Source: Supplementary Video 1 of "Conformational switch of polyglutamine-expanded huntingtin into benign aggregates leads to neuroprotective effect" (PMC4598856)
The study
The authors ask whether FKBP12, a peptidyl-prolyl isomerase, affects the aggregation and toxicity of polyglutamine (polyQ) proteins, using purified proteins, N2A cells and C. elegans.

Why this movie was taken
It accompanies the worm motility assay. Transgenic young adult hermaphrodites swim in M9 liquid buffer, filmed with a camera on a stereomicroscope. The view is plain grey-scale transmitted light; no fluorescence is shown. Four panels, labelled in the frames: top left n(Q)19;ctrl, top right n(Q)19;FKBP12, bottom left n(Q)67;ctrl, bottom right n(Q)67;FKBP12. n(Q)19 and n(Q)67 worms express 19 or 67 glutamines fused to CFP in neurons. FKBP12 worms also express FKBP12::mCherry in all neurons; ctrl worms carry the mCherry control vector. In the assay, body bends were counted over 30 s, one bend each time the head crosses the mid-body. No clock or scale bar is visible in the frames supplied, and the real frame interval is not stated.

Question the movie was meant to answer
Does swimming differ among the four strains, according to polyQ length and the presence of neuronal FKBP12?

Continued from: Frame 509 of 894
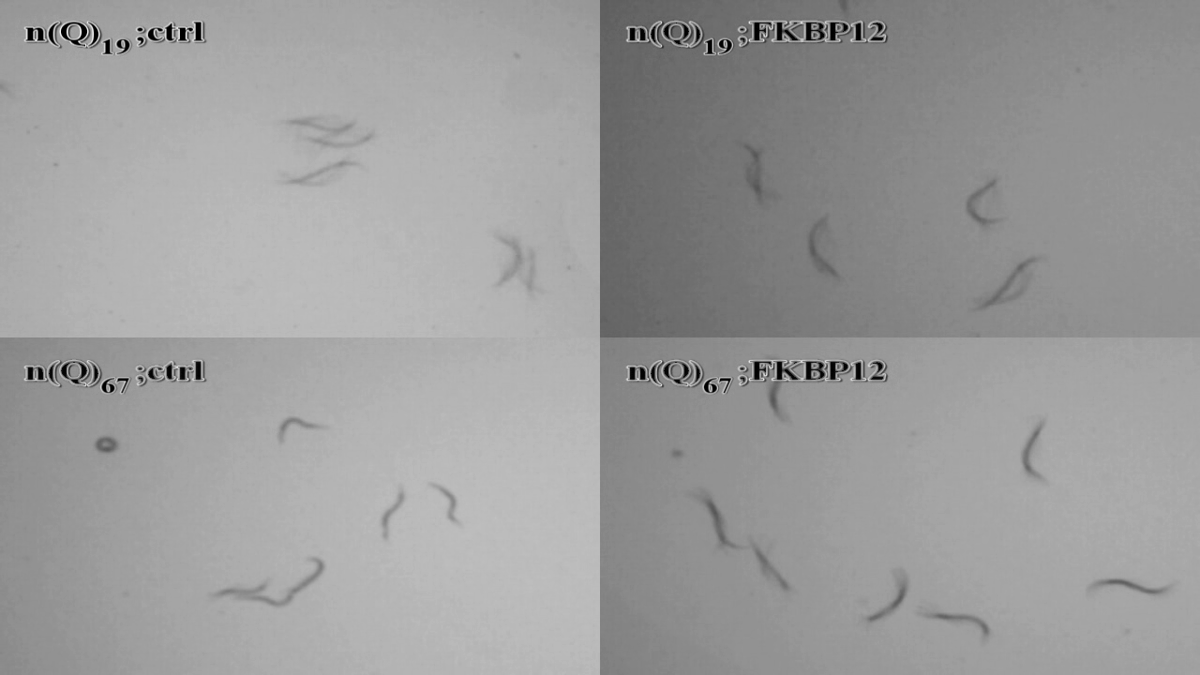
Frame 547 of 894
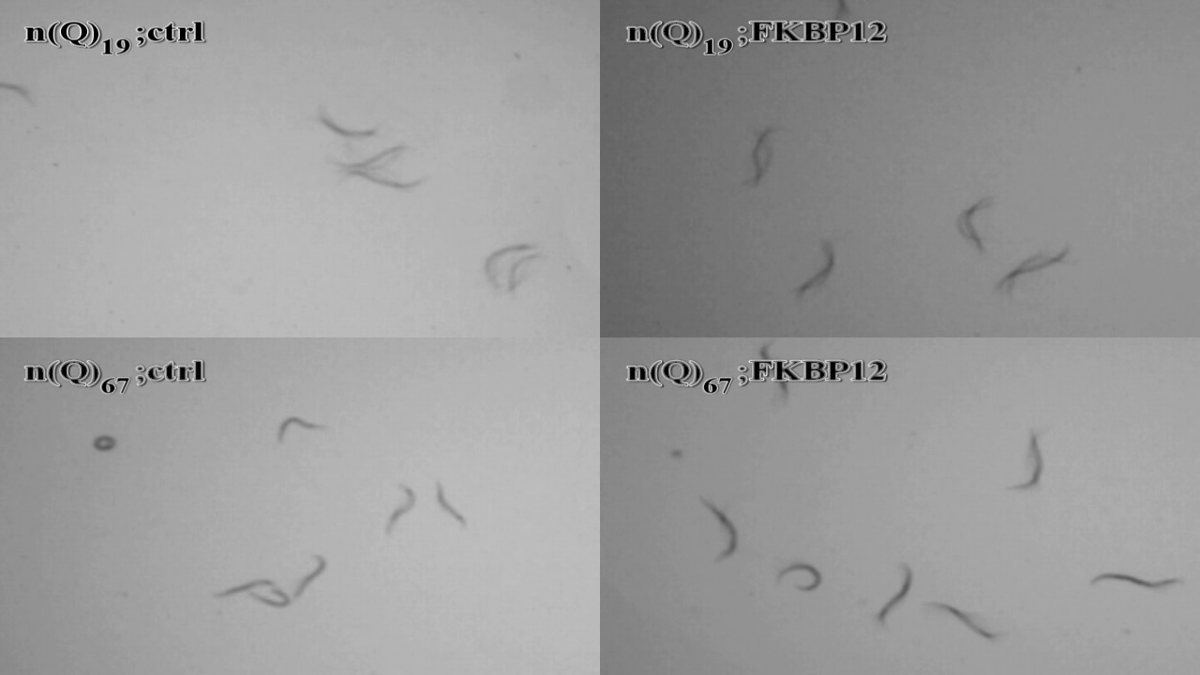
The motor circuit of the mid-panel Q67 control completes the crossover it had stalled. The sigmoid resolves at about frame 517 into a bend to the side opposite the one it held before; the worm then relaxes and bends to that new side again. Its right-hand neighbour also crosses over, passing through a sigmoid to a shallow opposite bend at about 533–541 and then straightening. Both switches are shallow and slow, so the opposing muscle can be recruited even when the handover is late, which again fits weak triggering or propagation. The hook and coil persist.

Most Q67;FKBP12 worms keep their established paces: the upper worm crosses through near-straight to the opposite bend and returns in about 26 movie frames, and the leftmost in about 20–22. The lone right-hand worm mostly arches to one side or flattens. The leftmost worm's neighbour changes its bend, nearly straightens, then curls into a hook over the last two samples; whether this is another brief coil or sustained one-sided drive is still open. Two close Q19 controls keep reversing, often curving in opposite directions, so short-tract worms still appear fastest.

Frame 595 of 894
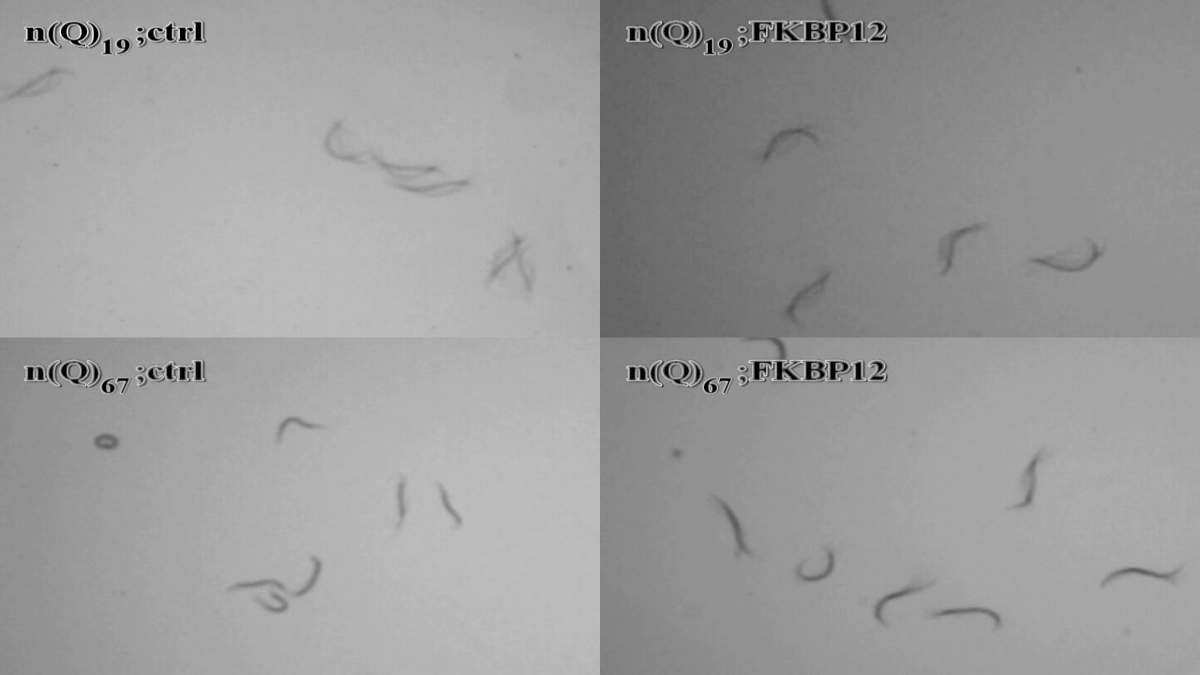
The motor circuit of the hooked Q67;FKBP12 worm releases its bend, answering my open question: the hook closes almost to a ring, loosens, passes through shallow and nearly straight postures, then re-forms at the end. Sustained one-sided drive is therefore unlikely, though its rhythm is uneven. The upper worm again runs through bend, opposite bend and sigmoid twice at about 25 movie frames per sequence, and the leftmost follows a similar pattern in about 20–22. The left worm of the lower pair needs about 35 frames to return to a bend, so neuronal output still differs between animals carrying FKBP12.

The mid-panel Q67 control bends, nearly straightens, re-bends to the same side and straightens again, while its right-hand neighbour hooks and relaxes without a full crossover. Relaxation again works better than recruitment of the opposite side, probably a neuronal fault. The upper hook and tight coil persist. Q19 worms still reverse at nearly every sample, with or without FKBP12.

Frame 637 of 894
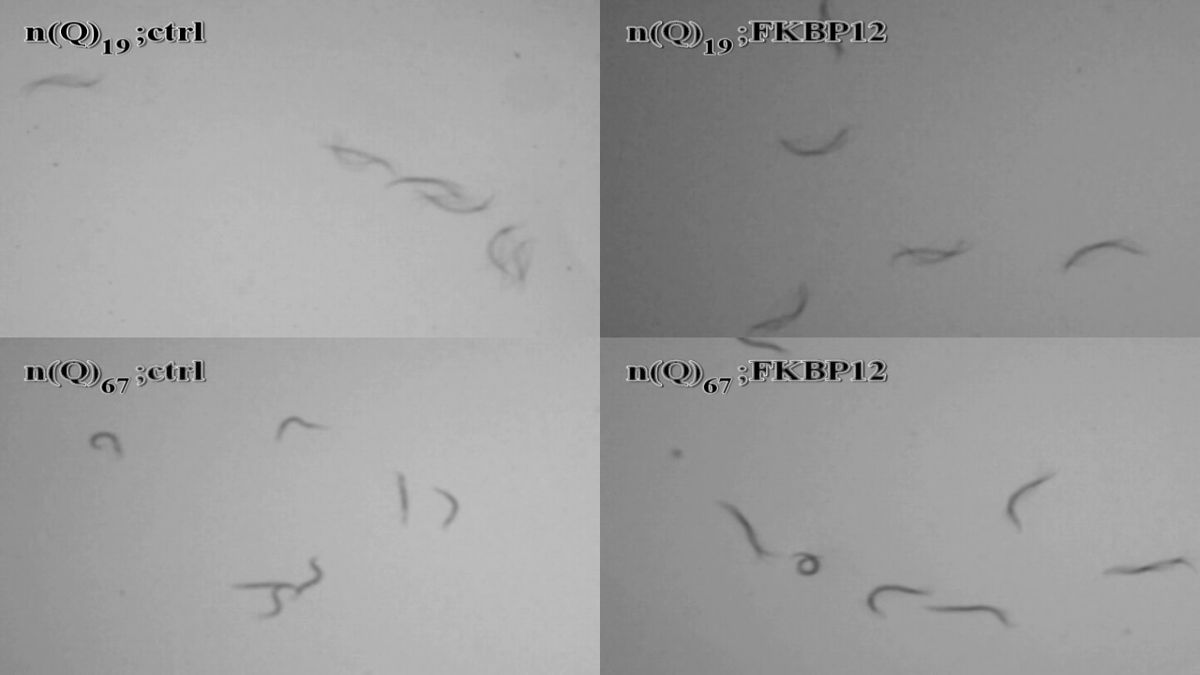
The motor circuit of the tightly coiled Q67 control worm finally lets go: the ring loosens over some 30 movie frames and then within about one sample has opened into a hook. This rules out the inert animal I had allowed for. Its muscle can relax, so the long coil probably reflects prolonged one-sided neuronal drive or poor inhibition of the contracted side. The mid-panel control bends, holds for about three samples and straightens without crossing over, while its right-hand neighbour re-bends to its old side and holds, and the upper hook persists.

In the Q67;FKBP12 panel, the worm beside the leftmost does the reverse, closing from a hook into a ring and staying coiled through the last several samples. I called sustained one-sided drive unlikely in this animal too soon, although a behavioural coil still fits. The upper and leftmost worms keep switching sides, returning to similar bends about every three samples, so improved rhythm coexists with occasional long coils. Q19 worms keep thrashing, with or without FKBP12.

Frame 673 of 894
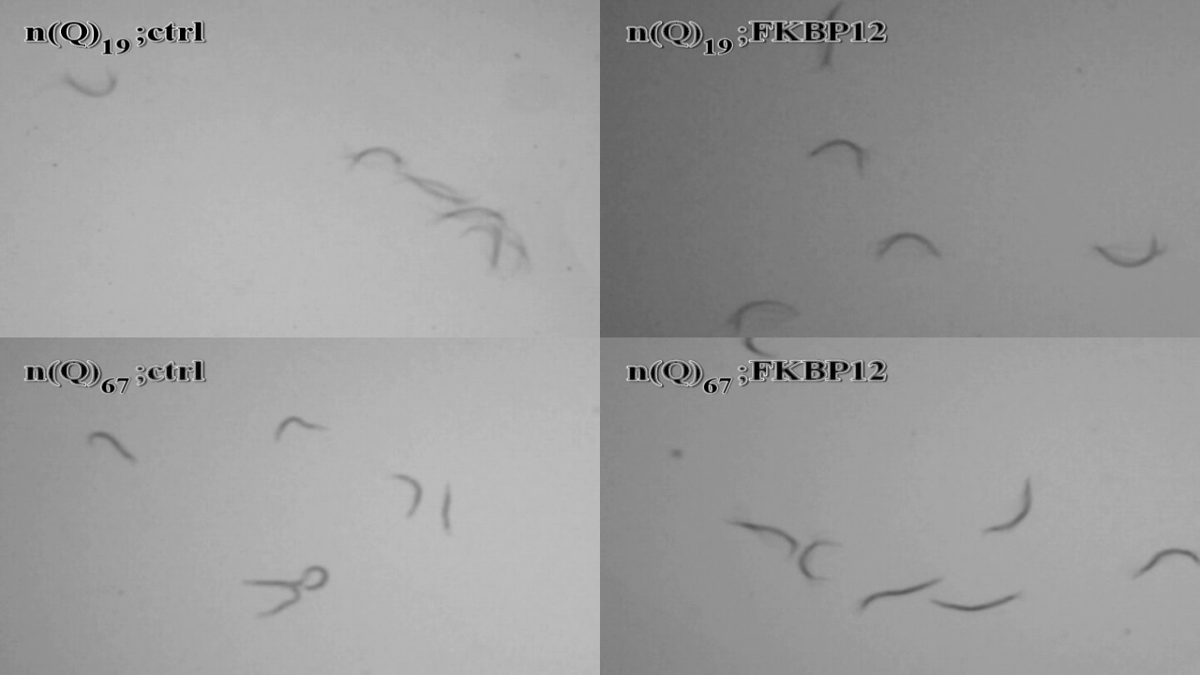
The motor circuit of the coiled Q67;FKBP12 worm releases its sustained contraction. The ring loosens into a hook, runs almost straight, then re-bends into a C, apparently toward the same side, so this coil was temporary too. The leftmost and upper worms each pass through opposite bends and return after about 24 movie frames. Freely visible Q19 worms return after about 16, so these FKBP12 worms still run at about two-thirds of the Q19 pace.

Among Q67 controls, the formerly tight coil keeps opening, from hook to shallow arch, over the whole interval. This slow release suggests declining one-sided drive rather than active recruitment of the opposite muscles. The mid-panel worm bends quickly, then holds that bend, while its right-hand neighbour straightens and only hints at crossing over. A worm in the lower cluster closes into a loop, and the upper hook persists. Contraction remains available; timely alternation, probably set by neurons, remains the weak step.

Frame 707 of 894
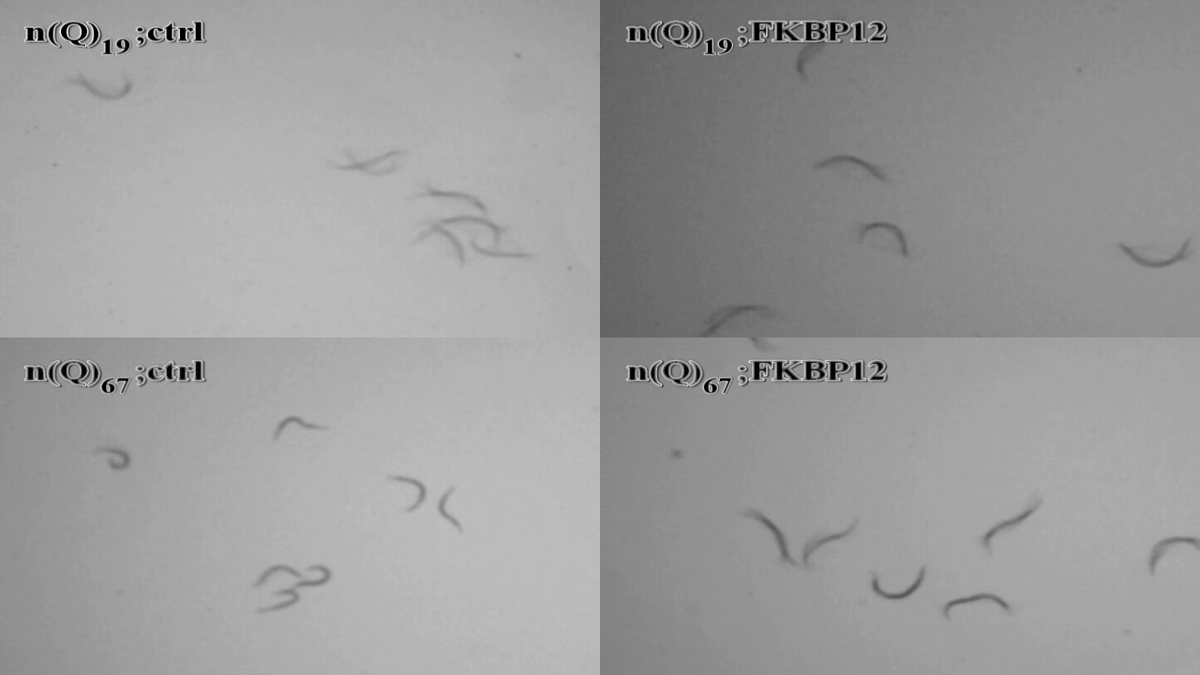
The motor circuit of the formerly ring-shaped Q67;FKBP12 worm, beside the leftmost animal, regains dorsoventral alternation. It swings from its C-bend to the opposite bend and back in about 23 frames, so the coil did not leave lasting one-sided drive. The leftmost and upper worms complete similar reversals. The lower pair is slower: one holds a deepening U, while the other flattens before arching the opposite way.

Among Q67 controls, the right-hand neighbour completes a crossover: after straightening fully it curves to the side opposite its previous bend and deepens that curve slowly. The long-coiled worm instead recoils, apparently toward its old side, within about 20 frames, so its release was not followed by a crossover. The mid-panel worm and upper hook hold their bends, and the lower loop opens. Relaxation can therefore lead to contraction of the opposing muscle, but late and not in every animal, probably because of faulty neuronal triggering.

Several Q19 worms, with or without FKBP12, return to similar postures after about 16 frames, in smooth swings with no missed stroke, so they keep their lead.

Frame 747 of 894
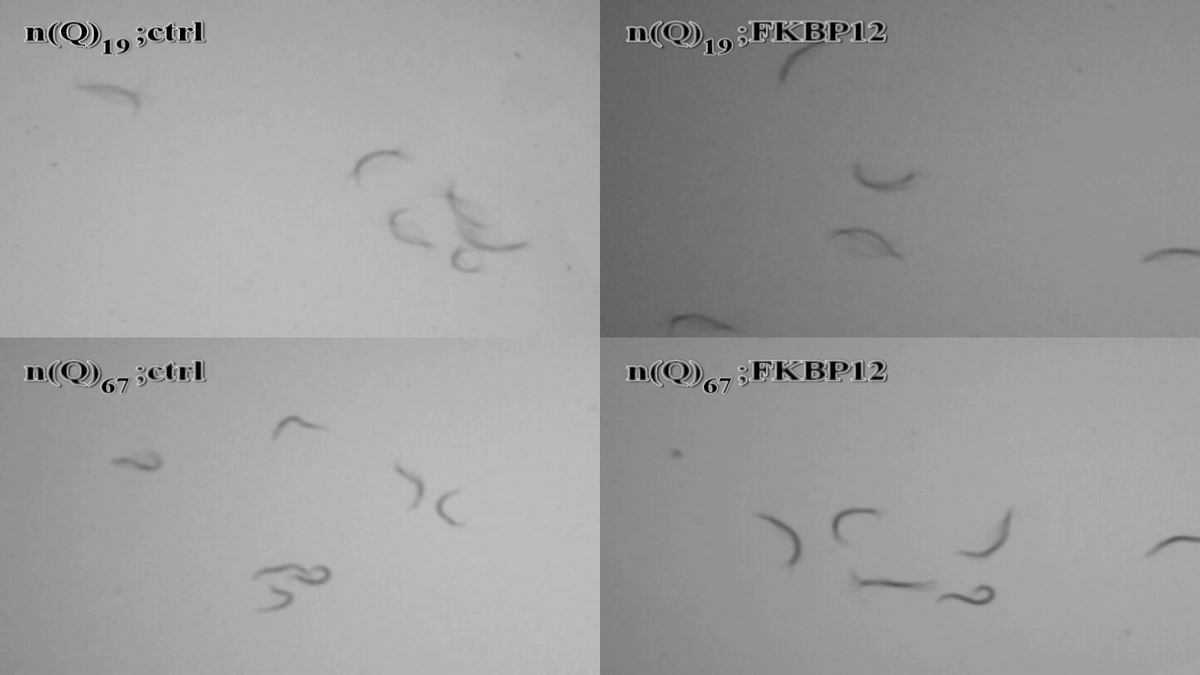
The motor circuits of two Q67;FKBP12 worms keep alternating while neighbours in the same strain stall. The leftmost and upper worms pass through opposite bends and return to similar postures after roughly 20–27 frames. The worm beside the leftmost crosses over once, then holds a C to one side for the last several samples, so its recovered alternation did not last. In the lower pair, one worm sits in a shallow sigmoid before flattening, and the other steadily curls one end into a loop while the rest bends the other way. The last two resemble Q67 control behaviour, so weak propagation or triggering probably persists, intermittently, despite FKBP12.

Among Q67 controls, the recoiled worm closes into a ring and then slowly extends one end, a partial release. The mid-panel worm nearly straightens, re-bends to its old side and relaxes again, while its neighbour gradually deepens one bend. The upper hook persists. Q19 worms keep reversing, with or without FKBP12.

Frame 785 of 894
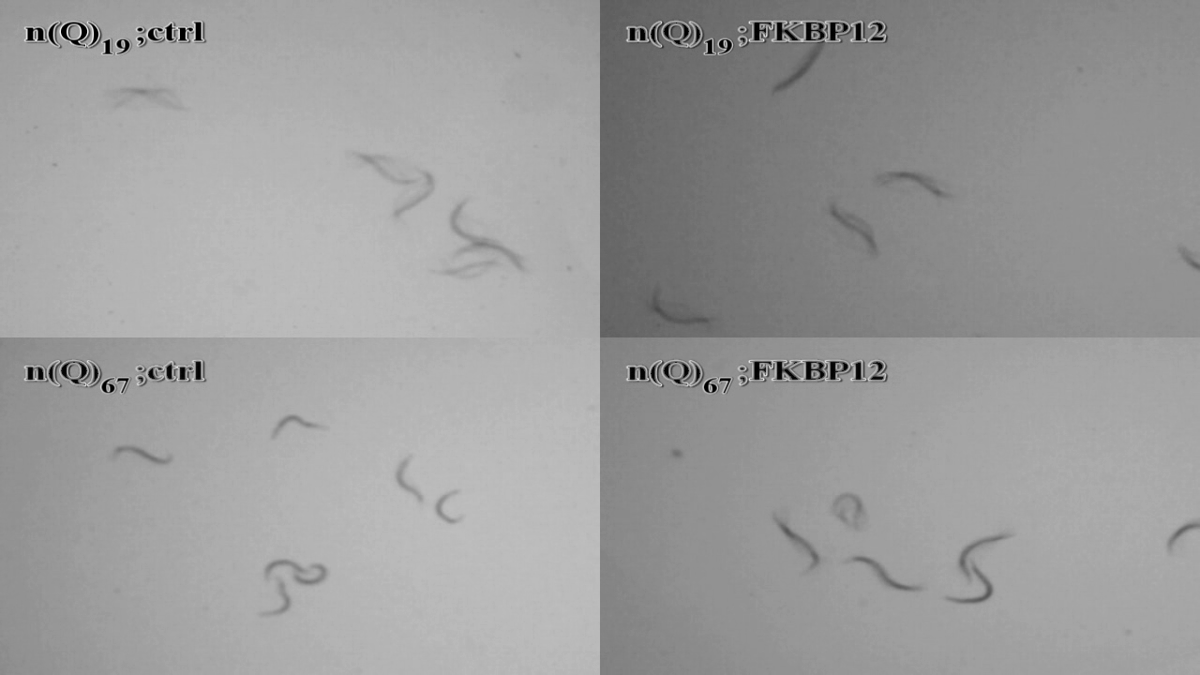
The motor circuit of the mid-panel Q67 control completes a dorsoventral crossover, but slowly: the worm relaxes its old bend, stays nearly straight for several samples, then curves to the opposite side, taking about 30 movie frames for one switch. A Q19;FKBP12 worm mostly reverses within about six. The recoiled control also lets go, unrolling gradually into a shallow sigmoid, while the right-hand neighbour and upper hook hold their bends. Opposing muscle can therefore be recruited, but late, which probably reflects weak neuronal drive or triggering.

The leftmost and upper Q67;FKBP12 worms keep regular rhythms, returning to similar bends after about 19 and 25 frames, so each probably runs at its own pace. The worm between them closes into a ring again, holds it for about 20 frames and only begins to loosen at the end. Such repeated coiling in one animal suggests recurrent one-sided drive, although behaviour remains possible. In the lower pair, the looped worm opens, while its partner passes from a deep U to a held sigmoid, so slow propagation also persists.

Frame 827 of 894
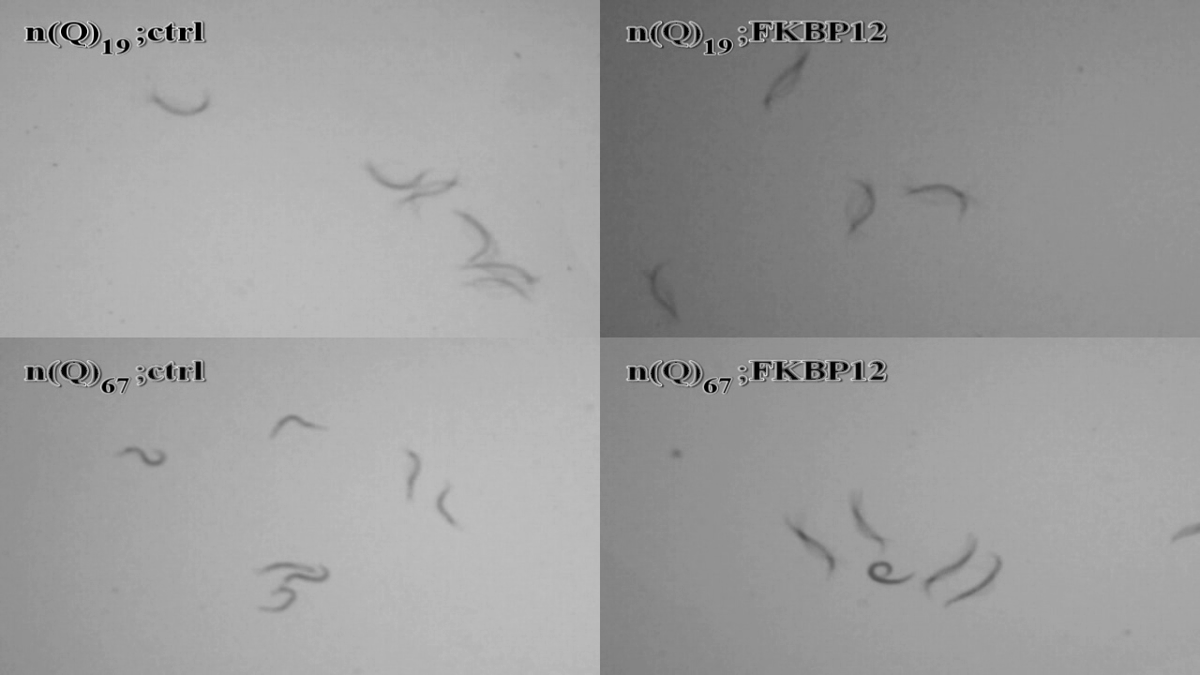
The motor circuit of the repeatedly ringed Q67;FKBP12 worm restarts dorsoventral alternation: the ring opens within about seven frames, the body stays shallow and nearly straight for about two samples, then arches and flips to the opposite bend. The worm just below it does the reverse, going from its held sigmoid to a hook and then a tight coil that persists to the end. Coiling therefore moves between animals rather than marking one failing worm, which suits either intermittent one-sided drive or a behavioural turn. The leftmost worm repeats its sequence about every 22 frames, against about 16 in Q19;FKBP12 worms, so it runs at a little over two-thirds of their pace.

Among Q67 controls, the right-hand neighbour holds its C for most of the interval and then opens abruptly. The mid-panel worm partly relaxes its bend, re-bends to the same side at about frame 811 and only then straightens. The formerly coiled worm tightens one end into a hook, and the upper hook persists. Late release without crossover again suggests unreliable neuronal triggering.

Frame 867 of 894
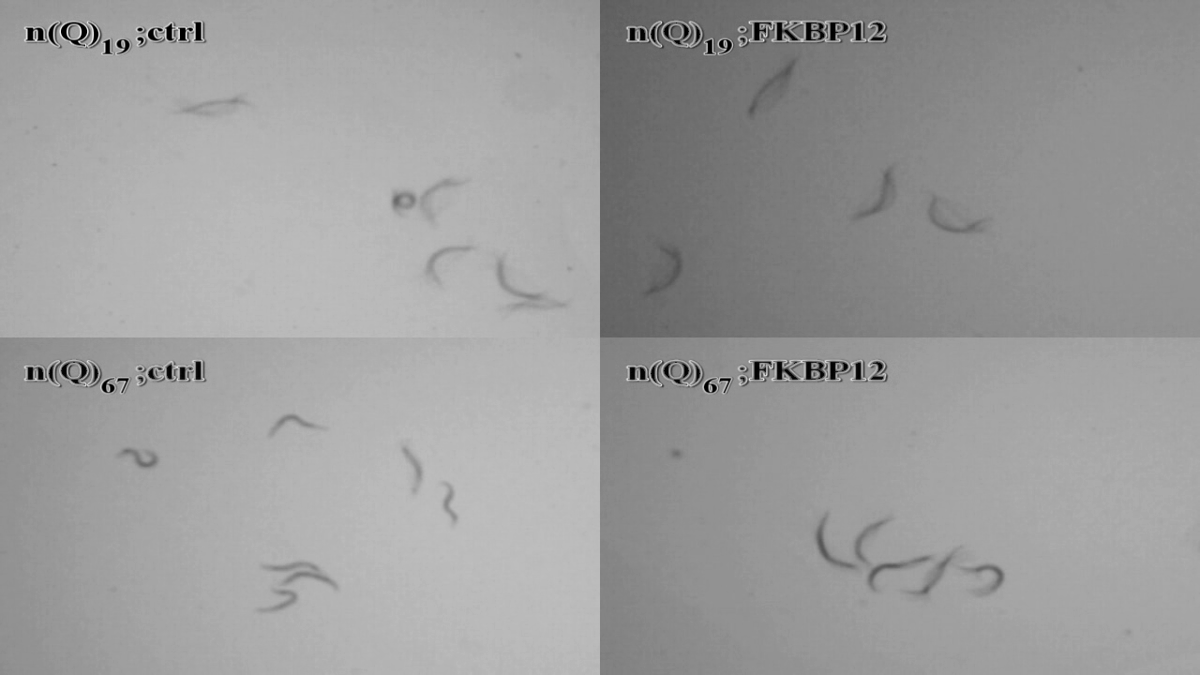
The motor circuit of a Q19 control worm stops alternating: the animal curls from a hook into a ring within about seven movie frames, then tightens it for the last 20 or so while its neighbours keep flipping at nearly every sample. My earlier statement that ringed Q19 worms reopen within a few samples was therefore too strong. Long coils occur without the expanded tract, so a behavioural turn becomes a better explanation for those in Q67 worms.

The mid-panel Q67 control, by contrast, crosses to the opposite bend and back in about 30 frames, faster than its early 38-frame rhythm and close to the pace of slower Q67;FKBP12 worms. Its circuit can still generate full cycles, so the Q67 fault is probably in sustaining them. Its neighbour slowly deepens an S, and the upper hook persists.

Among Q67;FKBP12 worms, the tight coil unrolls gradually into a shallow arch, while the right-hand worm of the lower pair hooks and stays hooked. The leftmost keeps its rhythm of roughly 20–27 frames, so switching remains better but uneven.

